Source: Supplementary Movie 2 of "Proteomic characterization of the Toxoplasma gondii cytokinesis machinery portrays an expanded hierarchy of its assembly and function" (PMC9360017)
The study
Toxoplasma tachyzoites divide by building two daughter cells inside the mother. A ring called the basal complex sits at the basal (posterior) edge of each growing daughter. The authors map the proteins of this ring, then tag them or remove them to test what they do in division.

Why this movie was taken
It is the untreated control for a protein-depletion experiment. The parasites carry BCC4, a basal complex protein, fused to a degron (BCC4-mAID-3xMyc) that destroys it when auxin (IAA) is added; here no IAA was given. They also express YFP-MORN1 from its own gene (green). MORN1 is a scaffolding protein known from earlier work at the basal complex, the centrocone (spindle pole) and the apical end of the cytoskeleton. Parasites grow inside human fibroblasts, which are not labelled. Filming began when small MORN1 rings were emerging around the MORN1 at the centrocones. Live Airyscan imaging at 37 °C, single panel, one frame every 3 min, printed clock 0 to 207 min. Scale bar 2 µm.

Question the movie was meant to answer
Where is MORN1 during division when BCC4 is present, and how does its pattern change over time?

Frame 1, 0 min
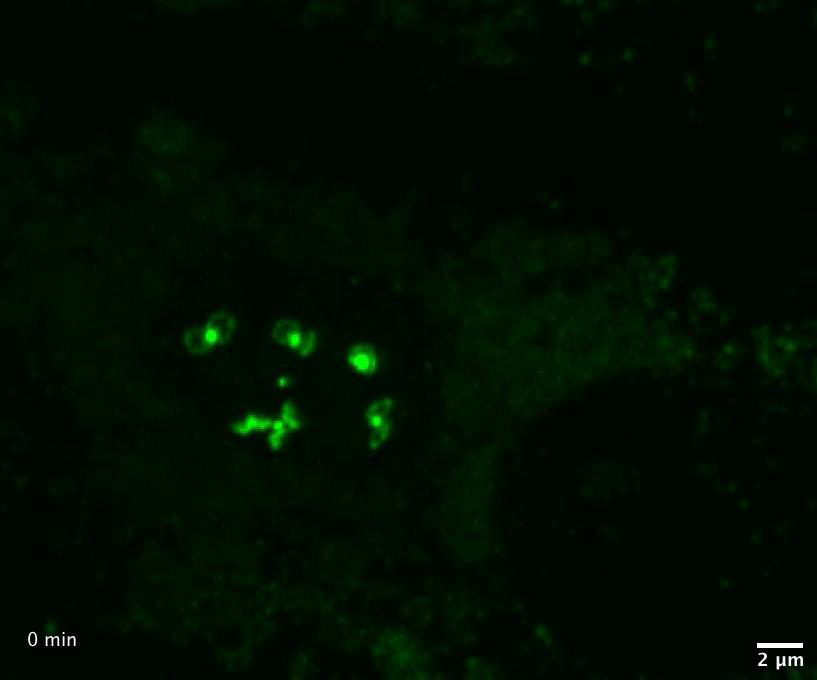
These *Toxoplasma* tachyzoites, dividing in step inside a fibroblast, have each begun building two daughters within the mother cell (endodyogeny). Each daughter grows as a scaffold of membrane sacs and microtubules that extends from its apical end toward its base, with the basal complex at the advancing edge. Earlier work shows that this ring widens as the bud enlarges around a dividing nucleus and other organelles, then narrows to close the daughter's base. MORN1 marks the ring and also the centrocone, the nuclear-envelope structure housing the spindle. BCC4 is intact here, so this movie sets the normal course of MORN1 against which its loss can be judged.

The buds are at an early stage. In three parasites, a compact MORN1 focus, the centrocone, sits between two small rings about 1 µm across, one per daughter; in a fourth, ring signal surrounds the focus, probably because the pair is viewed nearly along its axis. Four mothers at matching stages suggest a synchronous vacuole heading for eight daughters. The branched MORN1 structure nearby is probably the mothers' own basal complexes, gathered where their posterior ends meet. The small isolated spot could be an apical end, but its identity is uncertain.

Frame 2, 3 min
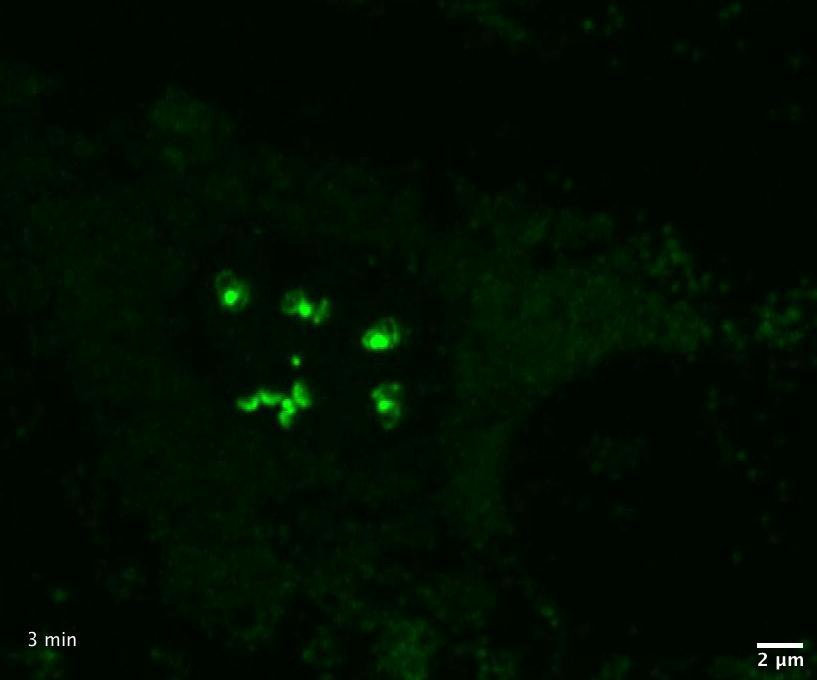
The daughters remain at the early bud stage: each mother still has one MORN1-rich centrocone closely flanked by small rings, and the rings stay about 1 µm wide, with no clear widening in 3 min. Each centrocone also remains a single compact focus.

What changes is mainly the orientation of the bud pairs. In the leftmost mother, two rings that had flanked the centrocone now partly overlap it, while the pair previously seen nearly end-on now shows separate ring arcs to one side of its focus. This supports the earlier reading that it was a bud pair viewed along its axis. The buds are probably tilting with the nucleus, or the whole parasite is rolling within the vacuole; without a membrane marker these cannot be separated. Host and parasites also shifted together, so that common movement is not bud growth.

The branched structure now resolves into about four linked lobes, strengthening the idea that the four mothers' basal complexes meet there.

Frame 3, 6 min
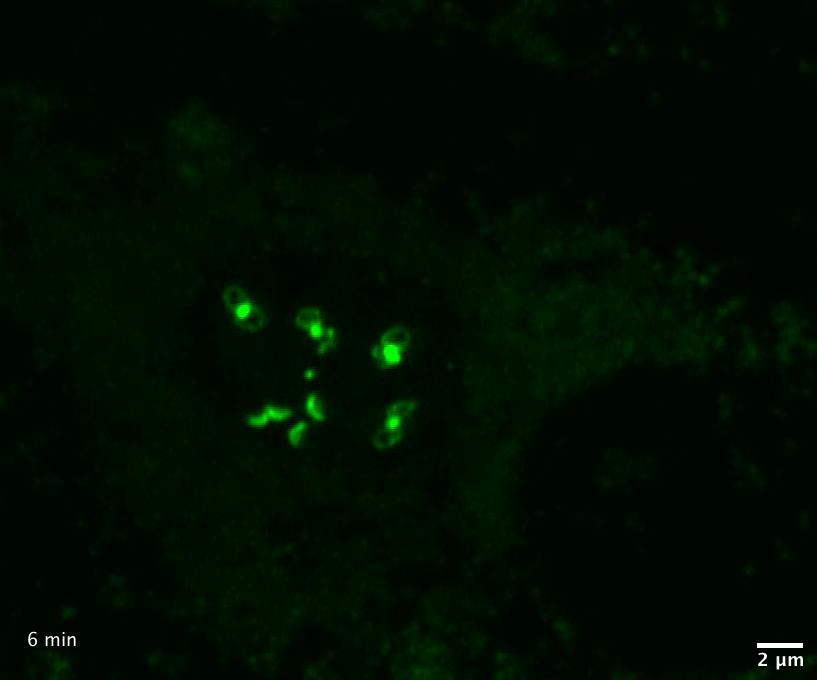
The daughters are still at the early bud stage. The MORN1 rings remain about 1 µm across, so no measurable widening has occurred. The two-daughter plan is clearer, though: in the leftmost and lower-right mothers, open rings now lie on opposite sides of one MORN1-rich centrocone. That fits buds forming beside a nucleus whose spindle poles have not visibly separated, although two closely spaced poles could still merge into one focus, especially in the upper-right mother, where it is broadest. The rings reappear as pairs too quickly for new assembly to be the likely cause; the bud pairs have probably tilted again.

The mothers' basal complexes now appear as four short, curved pieces, two touching and two separated by gaps. This supports one complex per mother rather than a continuous MORN1 structure. The mothers may still be joined by unlabelled cytoplasm at their posterior ends, and a shift out of focus could also hide a thin MORN1 link.

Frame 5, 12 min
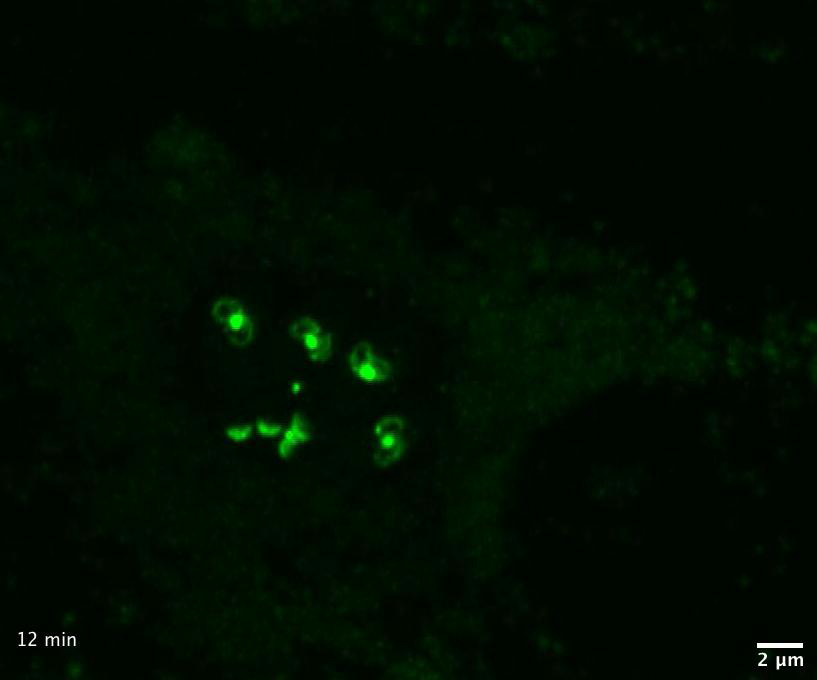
The daughters are still at the early bud stage, with two MORN1 rings beside one undivided centrocone focus in each mother. Several rings look slightly broader and rounder, most clearly in the leftmost and lower-right mothers, where they now measure about 1.2 µm or a little more. This could be the first widening of the basal complexes as the buds grow, but a changing tilt would alter their outlines by a similar amount, so growth is not yet established. The leftmost pair swung one way and then partly back, which fits rocking of the nucleus and buds, or of the whole parasite, better than progressive bud movement.

The mothers' basal complexes have regrouped: the two that touched are now apart, while the other two have come together. Pieces that separate and meet independently strengthen the case for one complex per mother, held close probably by an unlabelled posterior connection flexible enough to let them shift.

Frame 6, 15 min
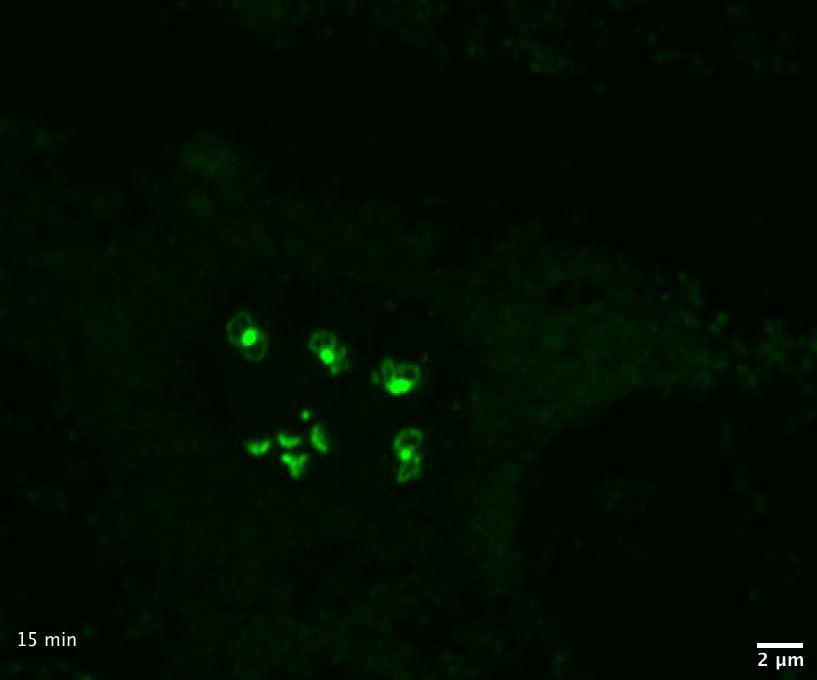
The upper-right mother gives the first hint that its spindle poles may be moving apart. Its centrocone has stretched from about 0.7 to 1 µm, along the line joining its two daughter rings. In earlier work the centrocone duplicates as mitosis proceeds, so each daughter can take one pole and its share of the nucleus. No gap divides this focus, however, and the bud pair has turned to show both rings on one side, so a better view of two poles already present could explain it. The other three centrocones remain compact.

The daughters' basal complexes have not clearly widened: the leftmost and lower-right pairs still span about 2.2 to 2.3 µm end to end. Their more oval or angular rings probably reflect tilt or movement during the scan.

All four mothers' basal complexes now stand apart, the strongest evidence yet for one per mother. Any posterior connection between mothers must therefore lack detectable MORN1 in this plane.

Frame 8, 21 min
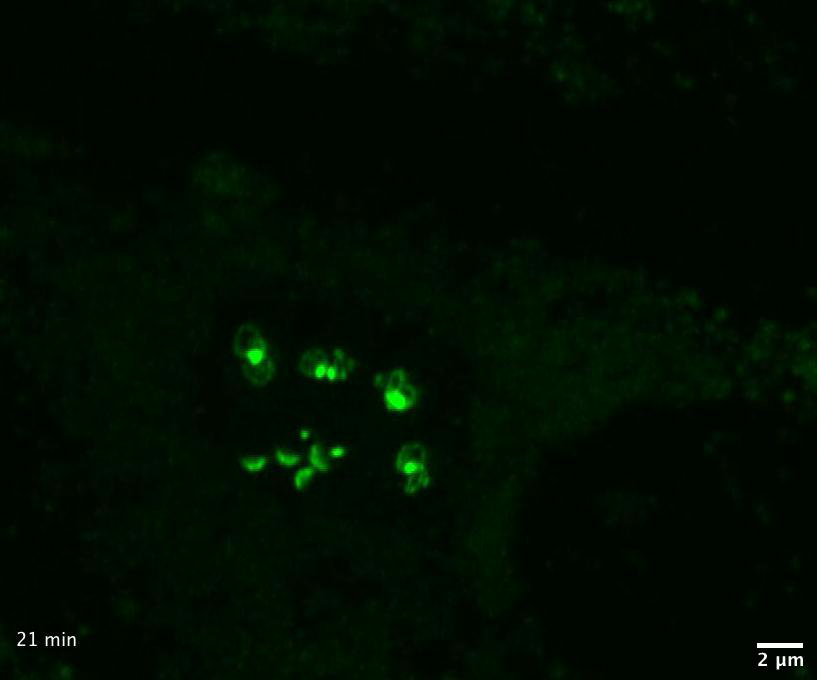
The spindle poles have now resolved as two in the upper-middle mother. Its single centrocone has given way to two MORN1 foci about 0.5 µm apart, one beside each daughter's basal complex. The arrangement fits duplicated centrocones, each partnered with one bud, as needed to give each daughter half the nucleus. This bud pair also turned, so the poles may have been separate earlier but stacked along the viewing axis. The upper-right centrocone, which I flagged first, remains an undivided elongated focus.

The leftmost mother gives the better sign of bud growth: its paired rings now span about 2.7 µm, up from 2.2, and look larger and fainter. Existing MORN1 spread around a wider basal complex would do this, though tilt could contribute; the lower-right pair has not lengthened.

The mothers' four basal complexes persist, two again touching. A compact MORN1 spot now lies beside them, probably a mobile piece that previously overlapped one. Its identity is uncertain.

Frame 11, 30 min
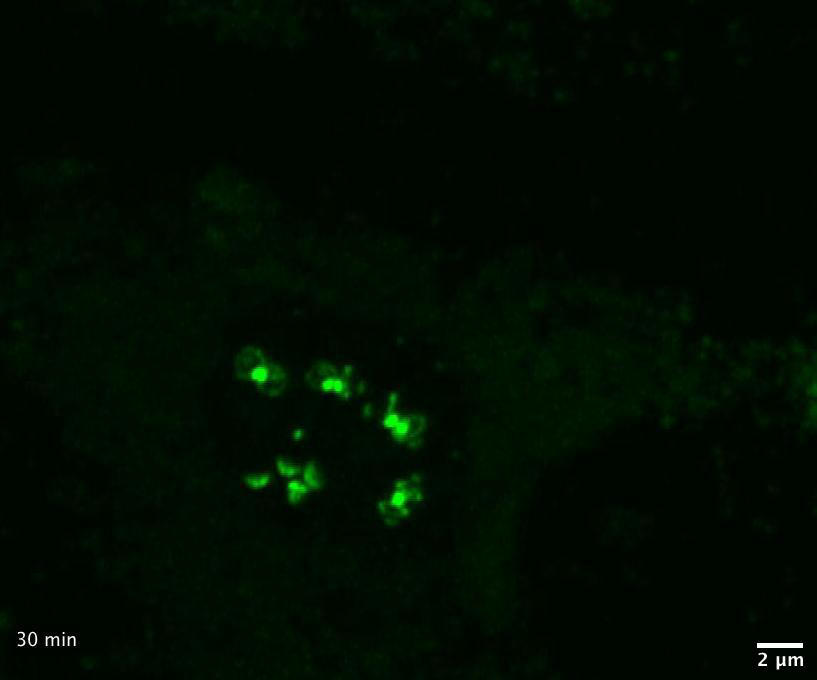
Two of the four nuclei now show duplicated spindle poles. The upper-right mother's stretched centrocone has resolved into two MORN1 foci about 0.6 µm apart, one toward each daughter ring, confirming the earlier hint. The upper-middle pair has stayed about 0.5 µm apart, even as that bud pair turned. Poles that persist but do not spread fit the compact spindle known in *Toxoplasma*, working inside an intact nuclear envelope. The leftmost and lower-right centrocones still look single, from slight asynchrony or from poles stacked along the viewing axis.

The upper-middle and upper-right buds have each gained a faint MORN1 spot at their outer edge. These could be the daughters' apical ends coming into view, since the apical end carries weak MORN1 in other parasites (PMC5477499).

The case for bud growth is stronger: the leftmost rings have kept a combined span of about 2.5 to 2.7 µm at several angles, so tilt alone is a poor explanation.

The compact MORN1 spot has crossed from outside the mothers' basal complexes into their midst and now overlaps one. The complexes kept their curved shapes, so it is a separate mobile body, perhaps leftover MORN1 in the shared posterior connection.

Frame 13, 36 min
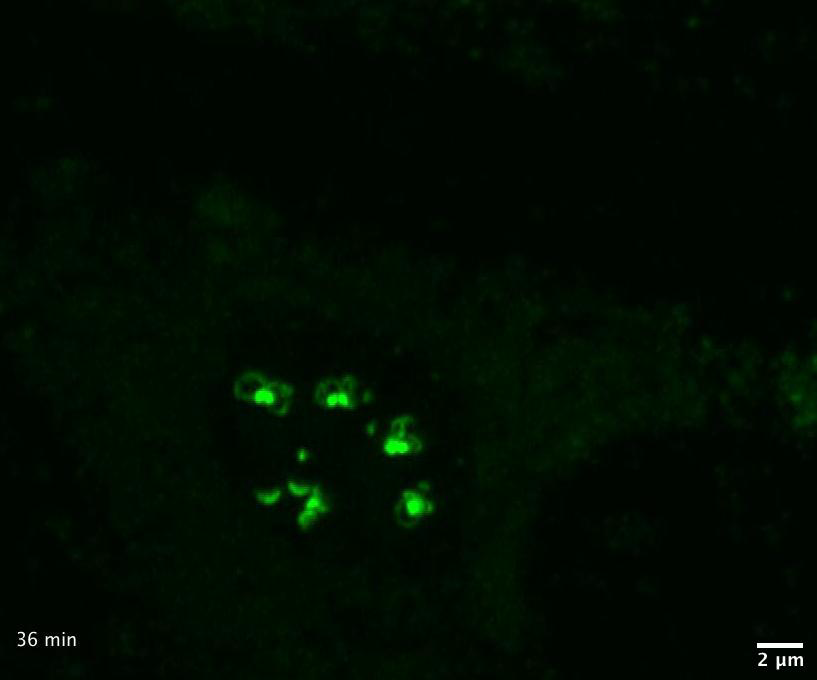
The leftmost nucleus now seems to be joining the two whose spindle poles are already resolved. Its round centrocone has become a broader, two-lobed MORN1 body about 0.9 µm long, drawn out roughly along the line of its daughter rings. The lobes still touch, so this is probable duplication rather than proven separation. The upper-middle and upper-right poles stay about 0.5 µm apart as their bud pairs turn, so the spindle is holding its length. Only the lower-right centrocone still looks single, and that bud pair has rotated so its rings overlap the focus, which could hide a second pole.

In the three upper mothers, the centrocones lie on the side of the rings facing the mothers' basal complexes. If this is not just tilt, the daughters' growing edges have yet to move past the spindle poles toward the mother's posterior. The rings show no clear further widening.

The mobile MORN1 spot apparently stays among the mothers' basal complexes, where two pieces now merge with it.

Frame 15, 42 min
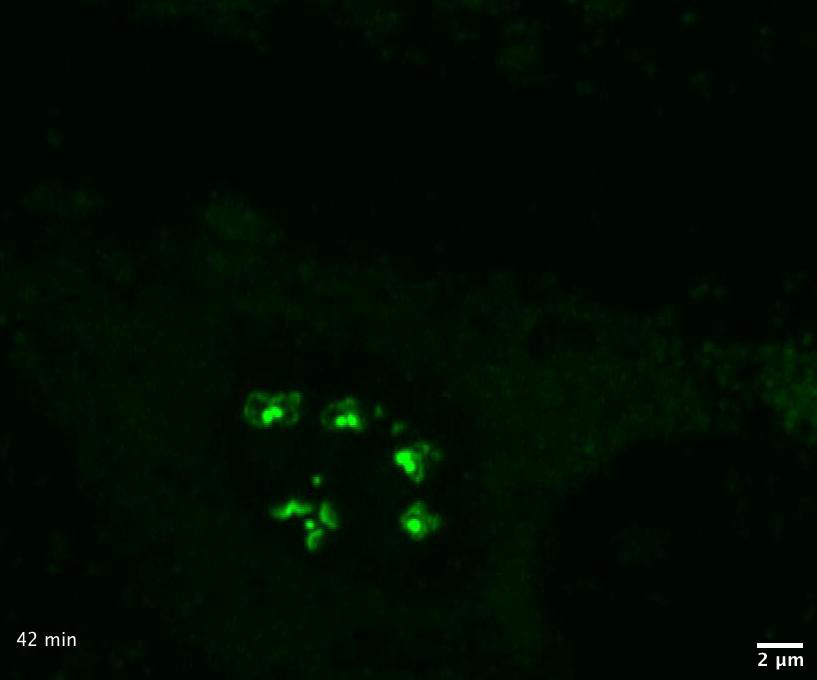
The leftmost nucleus now shows the duplicated spindle poles I called probable. Its two-lobed MORN1 body has resolved into two rounded, still-touching foci, making three of the four nuclei with paired centrocones. In the upper-middle mother, the poles briefly fused into one oblique body as the bud pair turned, then reappeared about 0.5 µm apart. The upper-right pair has also swung around without lengthening, so the spindles are probably holding a short, steady length while nucleus and buds rock together. The lower-right centrocone still looks single.

The centrocones still lie mostly on the side of their rings facing the mothers' basal complexes, despite this turning. That makes a chance tilt less likely and suggests the daughters' growing edges have yet to pass the poles. The leftmost rings span about 2.6 µm, so widening is slow or paused.

The mobile MORN1 spot has separated again, sitting among four mothers' basal complexes, two of them touching. Its apparent merger was therefore overlap or temporary contact.

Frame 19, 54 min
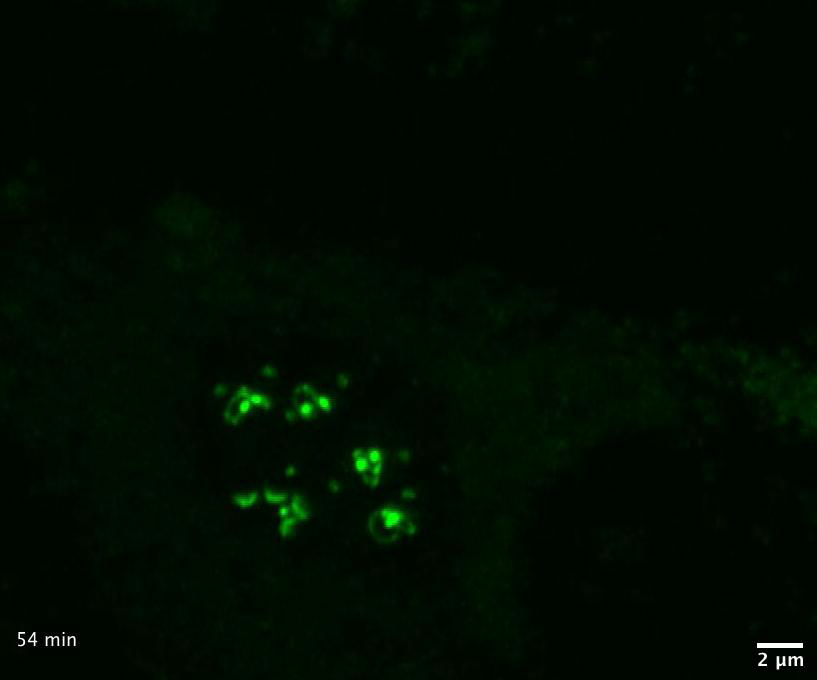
The daughters are now visibly taking shape as buds with two ends. Faint MORN1 spots lie 1 to 1.5 µm from the rings, and in the leftmost and upper-middle mothers one pairs with each daughter. They are probably the daughters' apical ends, a known MORN1 site, separating from the basal complexes as the scaffold between them lengthens. Two had stood beside the upper-middle and upper-right buds since about 30 min, and tilt may help reveal the rest, but similar spots now persist near all four mothers. One between the two right-hand mothers cannot be assigned confidently.

The lower-right mother has opened a MORN1 ring about 1.5 µm wide, held over several minutes, so basal complex widening is continuing there. Its centrocone has become lobed, hinting at the last pole duplication. In the upper-middle nucleus the poles now lie about 0.8 µm apart, unevenly up from 0.5, so my "steady length" spindle may be slowly extending, or turning into view.

The mothers' four basal complexes remain intact.

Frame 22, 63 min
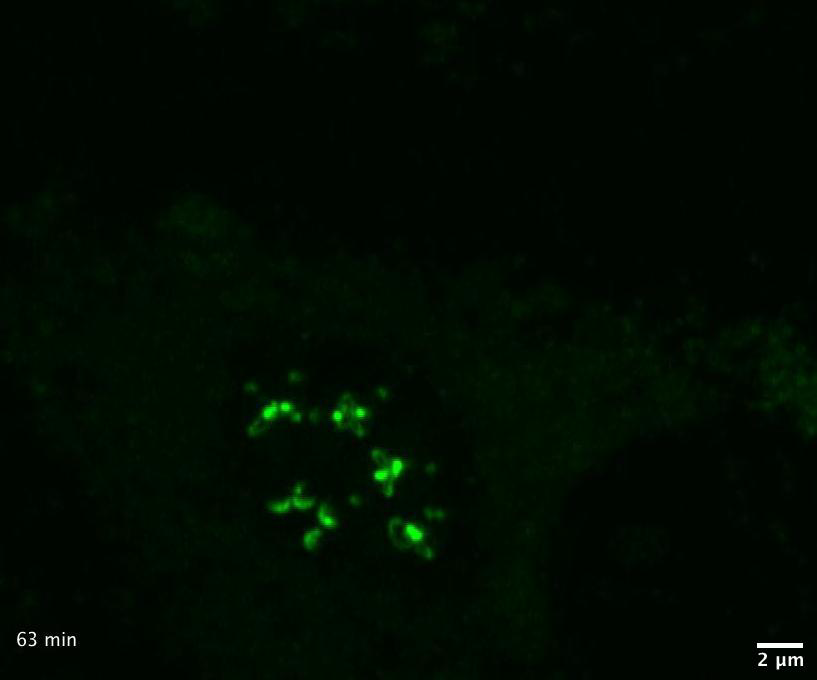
Nuclear division has advanced in the last mother to show it: the lower-right centrocone has drawn out from a lobed mass into a two-lobed MORN1 bar along the line between its daughter rings. The lobes still touch, about 0.4 µm apart, but the shape persists as the bud pair turns. All four nuclei have therefore probably duplicated their spindle poles, with this one lagging. The upper-middle poles have stayed 0.8 to 1 µm apart through several orientations, against 0.5 µm earlier, and the upper-right pair lies near 0.8 µm. My "steady length" spindle reading now looks wrong; slow extension fits better.

The lower-right mother also shows two faint MORN1 spots beyond its buds, so the spot I could not assign probably belongs to this pair, one apical end per daughter. The daughter rings show no convincing further widening.

The mothers' basal complexes persist while regrouping. The isolated MORN1 spot that has stood near them since the start now touches one, by contact or overlap. It is a second mobile body, distinct from the spot that has been moving among the complexes, and a fixed apical end would be unlikely to meet them.

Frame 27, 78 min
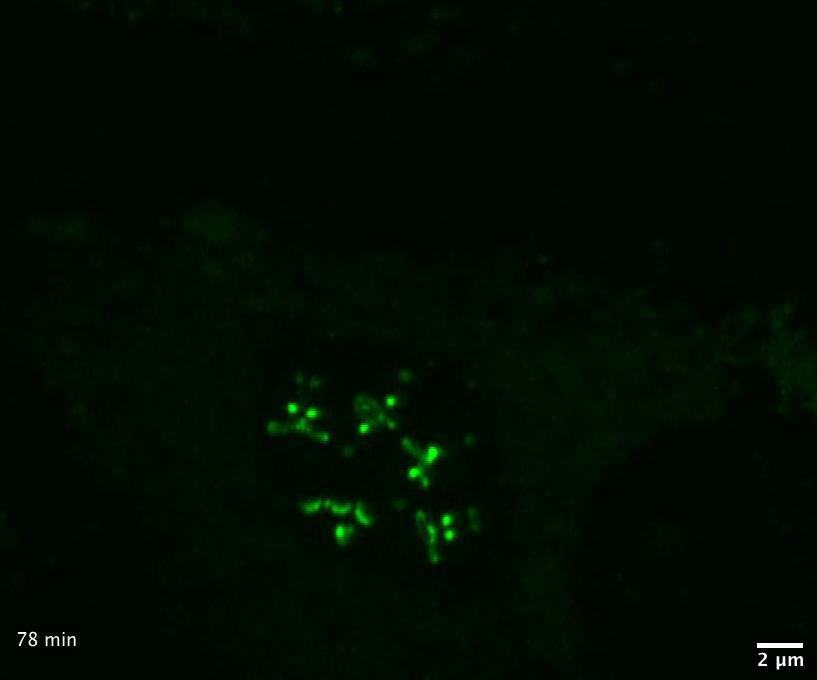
The daughters' growing edges have probably passed the spindle poles in at least two mothers, so each bud is starting to enclose its share of the nucleus. In the leftmost and lower-right mothers, MORN1 now reads from apical spots to paired centrocones to basal complexes nearest the mothers' own. That order has persisted in the leftmost since about 69 min, making a passing tilt less likely and reversing the arrangement I described at 36 and 42 min. The apical spots there lie about 2 to 2.3 µm from the rings, up from 1.5 to 1.8, as expected if the scaffold is lengthening. Their rings appear nearly edge-on without clear widening.

The lower-right poles separated into two foci at about 66 min and now lie about 0.6 µm apart, completing the set of four. The upper-middle poles lie about 1.7 µm apart and the upper-right about 1.2, supporting continued separation, perhaps because the elongating buds carry them.

The mothers' basal complexes persist, three now chained together. The isolated mobile spot came free of them once, at 66 min, then met them again and became indistinguishable.

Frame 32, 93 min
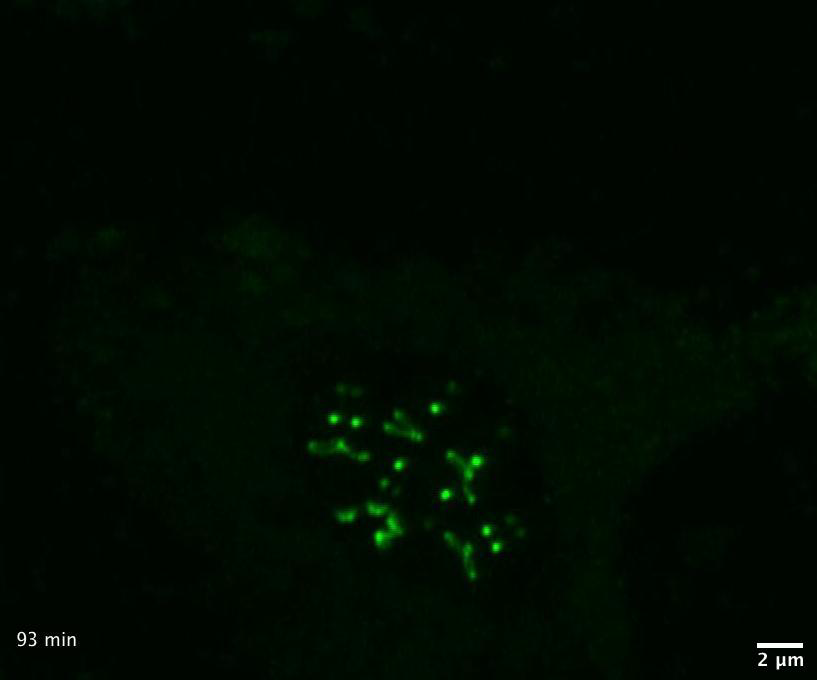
The daughters' growing edges have now probably passed the spindle poles in every bud but one: the outer centrocone of the upper-right mother still touches its ring. In the upper-middle and upper-right mothers the buds point in opposite directions. MORN1 reads apical spot, centrocone, basal complexes, centrocone, apical spot along one line, so each daughter's base faces its sister's. The apical spots already lay on opposite sides of these pairs at 63 min, so this is their lasting arrangement. The apical spots there have moved from about 4.2 to 5.2 µm apart, and the poles from 1.7 to 3.0 µm and 1.2 to 2.0 µm, fastest early in the upper-middle mother. A fibre is known to tether each centrosome to its daughter's apical end (PMC3519896), so poles would be carried apart this way.

The leftmost and lower-right buds do lie side by side. Their poles remain only about 1 µm apart, but the gap from poles to basal complexes has grown from roughly 0.8 to 1.2–1.4 µm, consistent with scaffold elongation around the nucleus. The rings have not widened clearly, so growth is now mainly lengthwise.

The mothers' basal complexes persist, regrouped again.

